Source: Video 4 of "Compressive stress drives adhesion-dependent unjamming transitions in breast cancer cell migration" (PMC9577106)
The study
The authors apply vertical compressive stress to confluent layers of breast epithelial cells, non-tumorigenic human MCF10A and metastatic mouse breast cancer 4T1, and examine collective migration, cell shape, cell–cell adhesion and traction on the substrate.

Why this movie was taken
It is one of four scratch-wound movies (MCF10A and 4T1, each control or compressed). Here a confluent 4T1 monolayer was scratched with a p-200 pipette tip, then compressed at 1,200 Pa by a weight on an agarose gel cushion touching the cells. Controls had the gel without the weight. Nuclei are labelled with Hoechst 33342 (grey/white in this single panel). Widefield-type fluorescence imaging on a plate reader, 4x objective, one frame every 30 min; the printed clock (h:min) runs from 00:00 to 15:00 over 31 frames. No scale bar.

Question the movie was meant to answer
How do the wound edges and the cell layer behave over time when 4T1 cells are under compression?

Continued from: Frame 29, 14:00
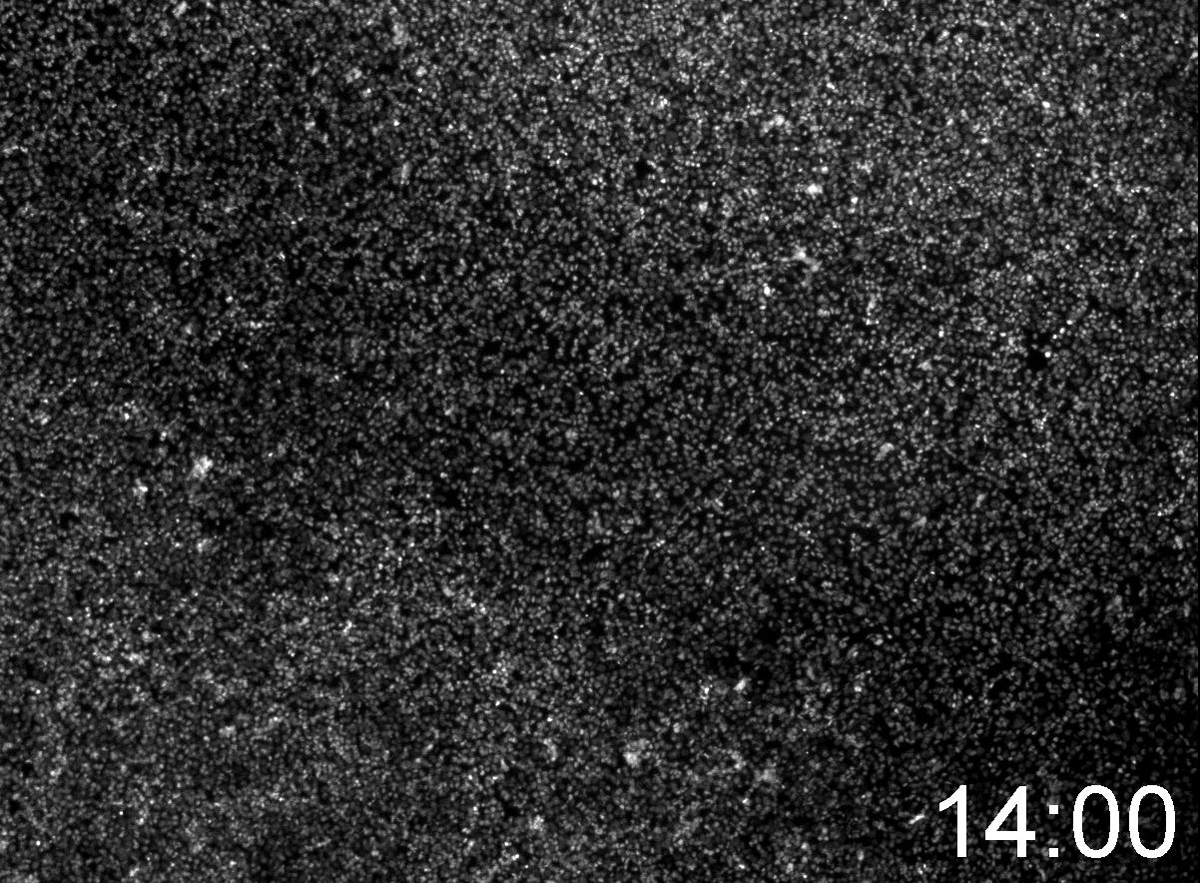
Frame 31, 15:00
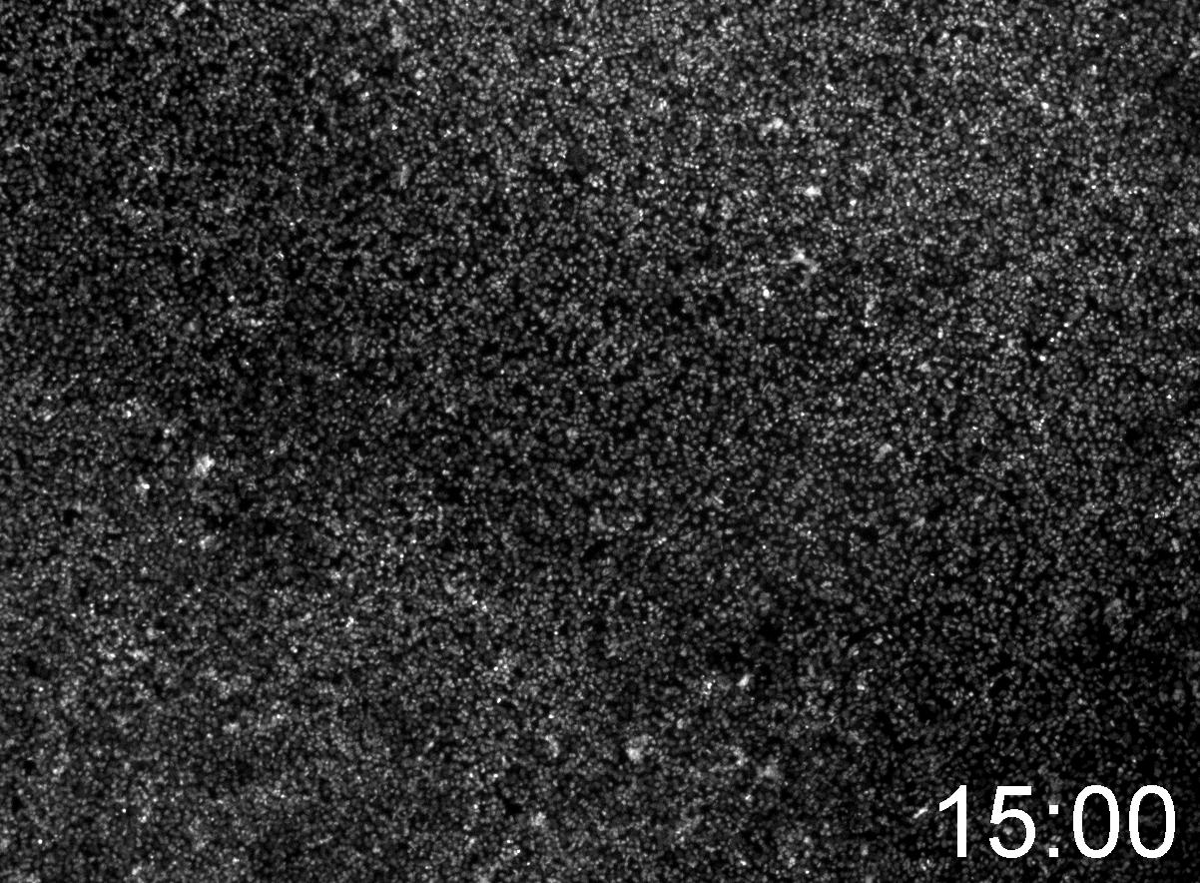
The compressed 4T1 layer is settling into a nearly stationary confluent sheet, with migration slow but not stopped. Clumps in the lower sheet still shift slightly toward the former wound, and those in the upper sheet creep the other way by a little less, so the lopsided flow has weakened. Crowding and contact restraint probably leave the cells little net direction to move. The old wound changes little in density and remains thinnest downstream, so refilling is incomplete.

Local repair continues: one small gap in the upper sheet closes by 14:30 and another, beside bright nuclei, shrinks then and is almost gone by 15:00. Neighbours probably crawl or are pushed in, though an actin purse-string could contribute. The gap ahead of the lower-sheet clump persists, perhaps because cells there are locally stretched.

Over 15 h, 4T1 cells under 1,200 Pa closed the wound while staying largely collective. Whether load accelerated this, or altered adhesion or traction, requires the control and other measurements.

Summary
The compressed 4T1 carcinoma sheets close the wound mainly by spreading and moving together, then refill it. At 00:00 crowded layers face a nearly empty strip. Within 30 min both margins step forward and small gaps close, then the fronts only creep until 02:00, probably as crowded edge cells flatten and protrude. From about 03:00 migration is clearly active and keeps speeding up. Nuclei thin out many rows behind the fronts and motion spreads backward into the layers, deepest in the lower sheet, so the rear is recruited faster than division can restore density. The fronts meet mid-wound by 07:30 and along the upstream half (farthest from the clock) by 08:00. Contact then zippers downstream until no open strip is visible at 10:00. The upper sheet slows soon after contact, while the lower sheet keeps flowing toward the join, fastest around 09:00, and the old wound becomes denser. The lower-sheet flow fades steadily from 10:00 and is slight by 15:00, probably through crowding and contact restraint. Junctions, protrusions, traction and division are inferred; Hoechst shows only nuclei.

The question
The movie clearly describes the behaviour: under 1,200 Pa both edges advance as largely continuous fronts (00:00, 04:00), meet and zipper shut (08:00 to 10:00), and the layer refills and slows (12:00 to 15:00). No stream of cells breaks away; specks ahead of the upper front at 04:00 were debris left by the scratch. Compression therefore neither prevents closure nor visibly disperses the sheet. In the companion uncompressed 4T1 movie the gap, although narrower at the start if the scale is the same, loses only about half its width in 15 h, and cells deep in the layer hardly move. This single pair fits faster closure with deeper recruitment under load. It does not prove it, because the two layers differ in wound width and probably density. Replicates matched for both, and direct measurements, are needed, and adhesion, cell shape and traction cannot be read from nuclei.

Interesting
1. The upstream region closes first although its gap starts widest. Local crowding, scratch damage or uneven load could set speed, or cells could enter from outside the field. The pattern is clear, the cause unknown. Wider imaging with a pressure map and density-matched wounds would test it.

2. Flow becomes lopsided after contact: around 10:00 lower-sheet cells move toward the join about five times as fast as upper-sheet cells, and the difference fades by 14:00. The lower front had already covered more ground before contact. Unequal crowding pressure, persistent polarity or uneven load could drive this. I am sure of the asymmetry, because nuclei and most clumps show it. Traction and stress mapping, and blocking division, would separate the causes.

3. A bright clump in the lower sheet stays nearly fixed as cells pass it until about 08:00, then drifts modestly toward the join, less than half as far as the nuclei around it. It may have partly lost anchorage, or been dragged by a more cohesive layer. The movement is fairly certain, the explanation a guess. A viability dye with membrane and E-cadherin reporters, and beads as passive tracers, could test it.

